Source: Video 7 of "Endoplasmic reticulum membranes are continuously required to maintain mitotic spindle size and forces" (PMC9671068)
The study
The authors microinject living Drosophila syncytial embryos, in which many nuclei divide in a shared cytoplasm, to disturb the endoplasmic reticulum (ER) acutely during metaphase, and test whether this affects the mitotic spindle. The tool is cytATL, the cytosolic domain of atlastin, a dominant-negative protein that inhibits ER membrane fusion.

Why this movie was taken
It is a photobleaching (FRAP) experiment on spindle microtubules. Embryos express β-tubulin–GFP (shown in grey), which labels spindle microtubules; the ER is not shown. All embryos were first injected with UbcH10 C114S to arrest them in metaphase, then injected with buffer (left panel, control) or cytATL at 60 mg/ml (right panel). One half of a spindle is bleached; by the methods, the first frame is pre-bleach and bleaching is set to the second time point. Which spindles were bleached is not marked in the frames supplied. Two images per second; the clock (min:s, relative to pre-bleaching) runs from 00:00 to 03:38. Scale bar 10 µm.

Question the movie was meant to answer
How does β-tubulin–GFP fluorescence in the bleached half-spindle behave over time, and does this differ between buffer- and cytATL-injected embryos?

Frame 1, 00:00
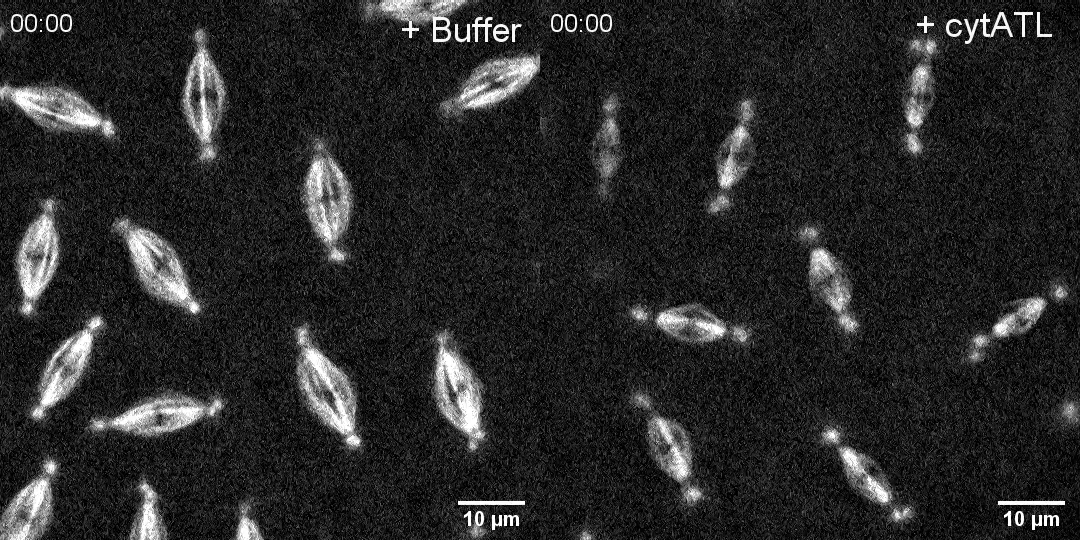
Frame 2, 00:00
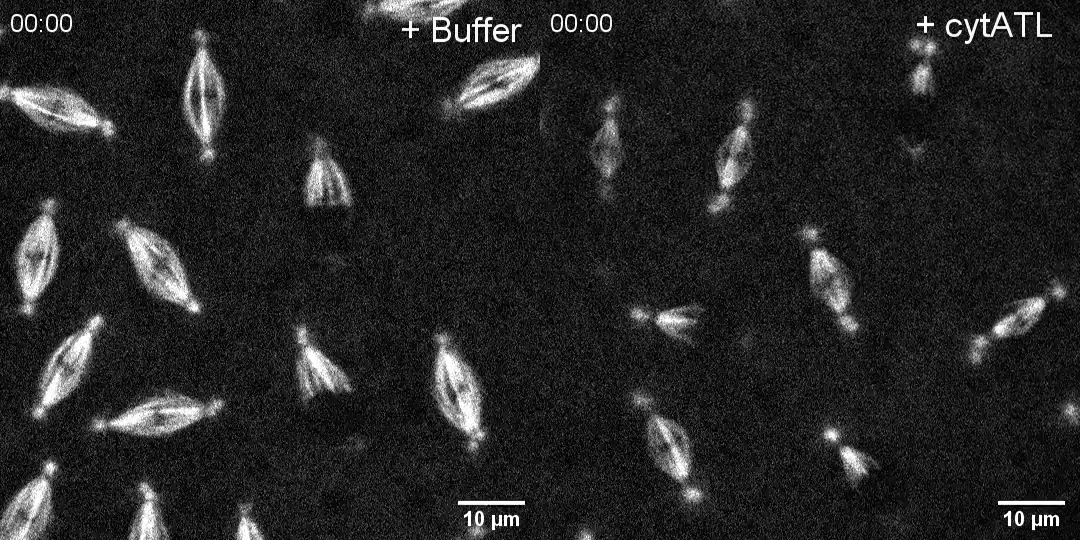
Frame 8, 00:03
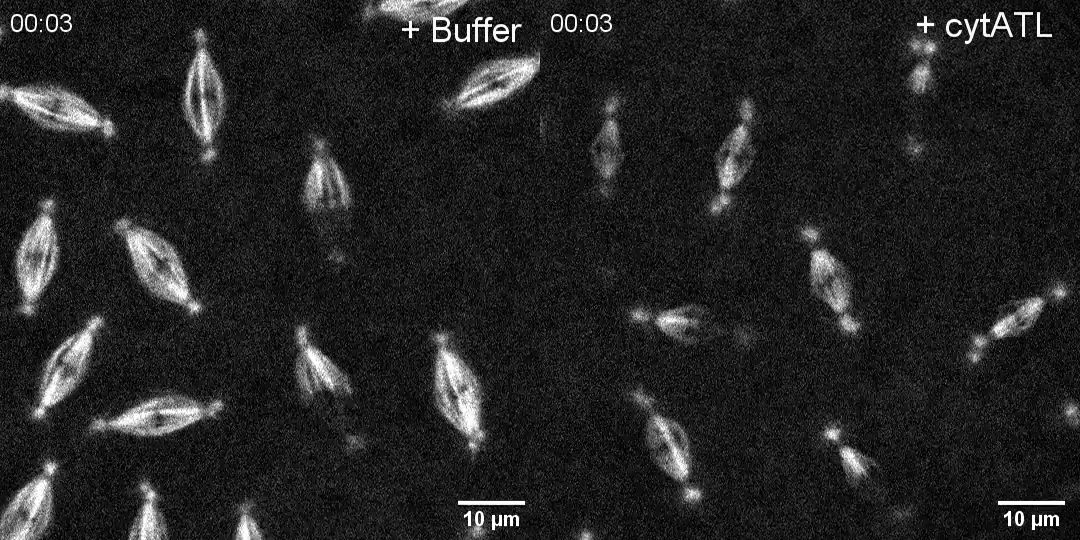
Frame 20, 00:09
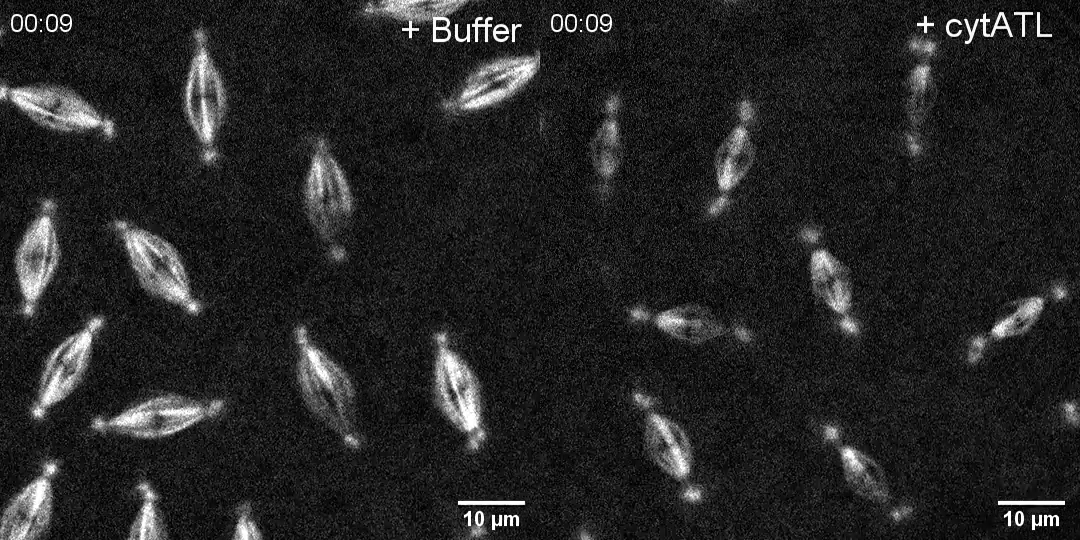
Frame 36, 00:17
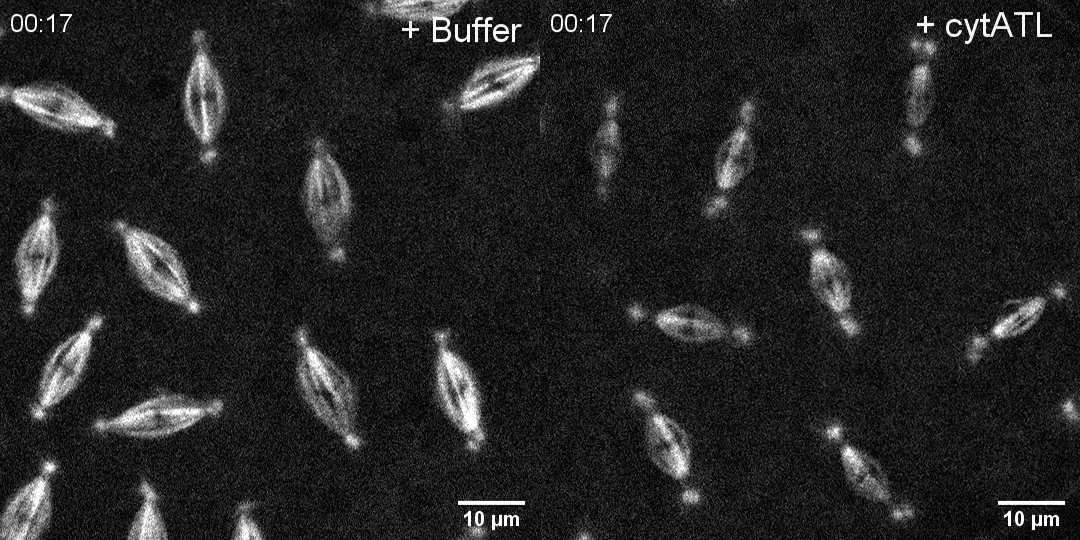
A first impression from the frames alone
Spindle body length and centrosome spacing are uncoupled with cytATL. Frames: cytATL bodies are about 9-10 µm against about 13 µm in buffer, yet centrosome spacing is only about a tenth less (roughly 15 against 17 µm), with faint gaps between body and centrosome. The short bodies neither collapse nor rejoin the centrosomes over 3.6 min. Inference: body length and centrosome position may be set by separate mechanisms, for example local assembly or envelope confinement for the body and astral/cortical forces for the centrosomes. One embryo each; the difference exists before bleaching, so onset is unseen.

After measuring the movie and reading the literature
Shrinking spindles leave their centrosomes behind
When the membranes around arrested fly-embryo spindles are disrupted, the spindle body shortens by a fifth to a third while its two centrosomes move together much less, so gaps open between them; the source paper already reports the shortening and the gaps, but does not plot the centrosome spacing.

What holds the centrosomes cannot be tested here: no movie disturbs asters, dynein or cortex. What can be tested is whether body and centrosome spacing change together.

In fly syncytial embryos the metaphase spindle lies inside an ER envelope, each centrosome just outside in its own ER shell. In this movie buffer spindles have bodies of 13.2 um and centrosomes 16.7 um apart (n=9); cytATL spindles have 9.3 and 15.2 um (n=8). All 8 cytATL body-to-spacing ratios lie below all 9 buffer ratios. Over the following 3 min neither length changes appreciably. With one embryo per arm, this movie alone cannot show cause.

Other movies follow the same spindles. In video 6, over about 8 min, cytATL bodies fell to 0.81 and spacing to 0.99, with body falling more in 14 of 14; buffer gave 0.93 and 0.97 (n=11). In video 8 one cytATL spindle went to 0.70 (body) and 0.87 (spacing), against 0.95 and 1.00 in buffer. In video 5, seen by ER alone, the cavity shortened to 0.78 and the centrosome holes came closer to 0.92-0.93, the cavity falling more in 7 of 7.

Several results limit this. Centrosomes moved inward in videos 5 and 8. Buffer spindles in video 6 also shortened a little, and at a stricter edge threshold the difference narrows (0.79 against 0.86). cytATL bodies in video 6 were already shorter at 00:30 (11.9 against 13.1 um), so part may be baseline or a fast onset. In this movie the two lengths correlate across cytATL spindles (rho 0.74, n=8). Video 5 buffer was not measured.

So disproportionate shrinkage is real in the cytATL spindles measured, and uncoupling is partial. Separate control of the two lengths is only partly supported. Unequal shrinkage follows if the pole attachment weakens and the body retracts. The centrosomes could then be held by asters, held in the ER shell, or passively left behind. Body and cavity shorten by similar amounts, but the movies do not show which leads.

The source paper has nearly all of this: body length, the body-to-MTOC gap, arrowheads on detachment, and a proposal that MTOC attachment helps balance spindle forces. Body plus two gaps gives about 12 against 11.3 um, so near-constant spacing is arithmetic on Fig 4D and 4F. The nearest other paper opened, on Rab1, reports short spindles but, in the passages read, no comparison with centrosome spacing. What is left as new is the same-spindle comparison. A useful next test is aster severing or dynein inhibition after detachment.

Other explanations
1. Passive lag: the centrosome is simply left in a viscous, ER-dense cytoplasm when its link fails. For: spacing hardly changes in V6; inward movement in V5 and V8. Against: nothing in these data. About 50%, at least as likely as active astral/cortical holding; not separable here.
2. Between-embryo size difference. Cannot explain the changes within spindles, but may explain part of the 9% spacing difference in V7 and the shorter cytATL bodies at 00:30 in V6. As whole cause 5%.
3. Ageing of the arrest: buffer spindles also shorten (V6 body 0.91-0.93; Fig 4D buffer 0 vs 10 min is significant). Explains part, not all: cytATL body falls further (p<0.0001). As whole cause 5%.
4. Dim tips lost below threshold. Edges are relative to each spindle's own body; minima metric agrees (V6 0.84 vs 0.95); ER cavity, another label, also shortens. For it: the V6 contrast narrows at 65% (0.79 vs 0.86). As whole cause 7%.
5. Tilt or focus would foreshorten both lengths together, so cannot give unequal change; adds noise (one V7 spindle is defocused; V7 is a single plane).
6. Centriole splitting moves the marker. Real (Fig 4G, S6), adds spacing error; by eye gaps also occur at unsplit poles, not counted.

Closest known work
PMC9671068 (source; opened, nearest): same effect, body length and gap both quantified. Left as new: only the same-spindle comparison of body with centrosome spacing.
PMC10690056 (opened, passages; nearest other paper): Rab1 loss in the fly syncytium gives short spindles and weak centrosome maturation; no comparison of body with centrosome spacing in the passages read.
PMC3898610 (opened, passages): mars/D-HURP and d-tpx2 embryos have shorter spindles, measured between centrosomes, so there the centrosomes themselves are closer.
Abstracts only: PMC317275 (spermatocyte spindles assemble with centrosomes kept away); PMC10911390 and PMC10627822 (asters/centrosomes space themselves without nuclei or chromosomes); PMC3069073 (cortical dynein against kinesin-14 in prophase pole spacing).

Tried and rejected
The first body edge detector stopped at the chromosome dip and returned zeros; replaced by the outermost 50% crossing between minima. In V8 the first seconds give unreliable body values, so frames 21-45 served as start. In V6 the 50% edge reaches the minimum in some attached spindles, so 35/65% and minima metrics were also given; at 65% the buffer bodies also shorten (0.86). Hand-placed centrosomes were rechecked with two centroid radii. Body axis and centrosome axis agree within about 1 degree in V6, but the axis was defined by the centrosomes, so this is no real test. V5 holes were placed by eye and re-centred; V5 buffer was not measured. V10 gave no test. No available movie tests cortex, dynein or asters.

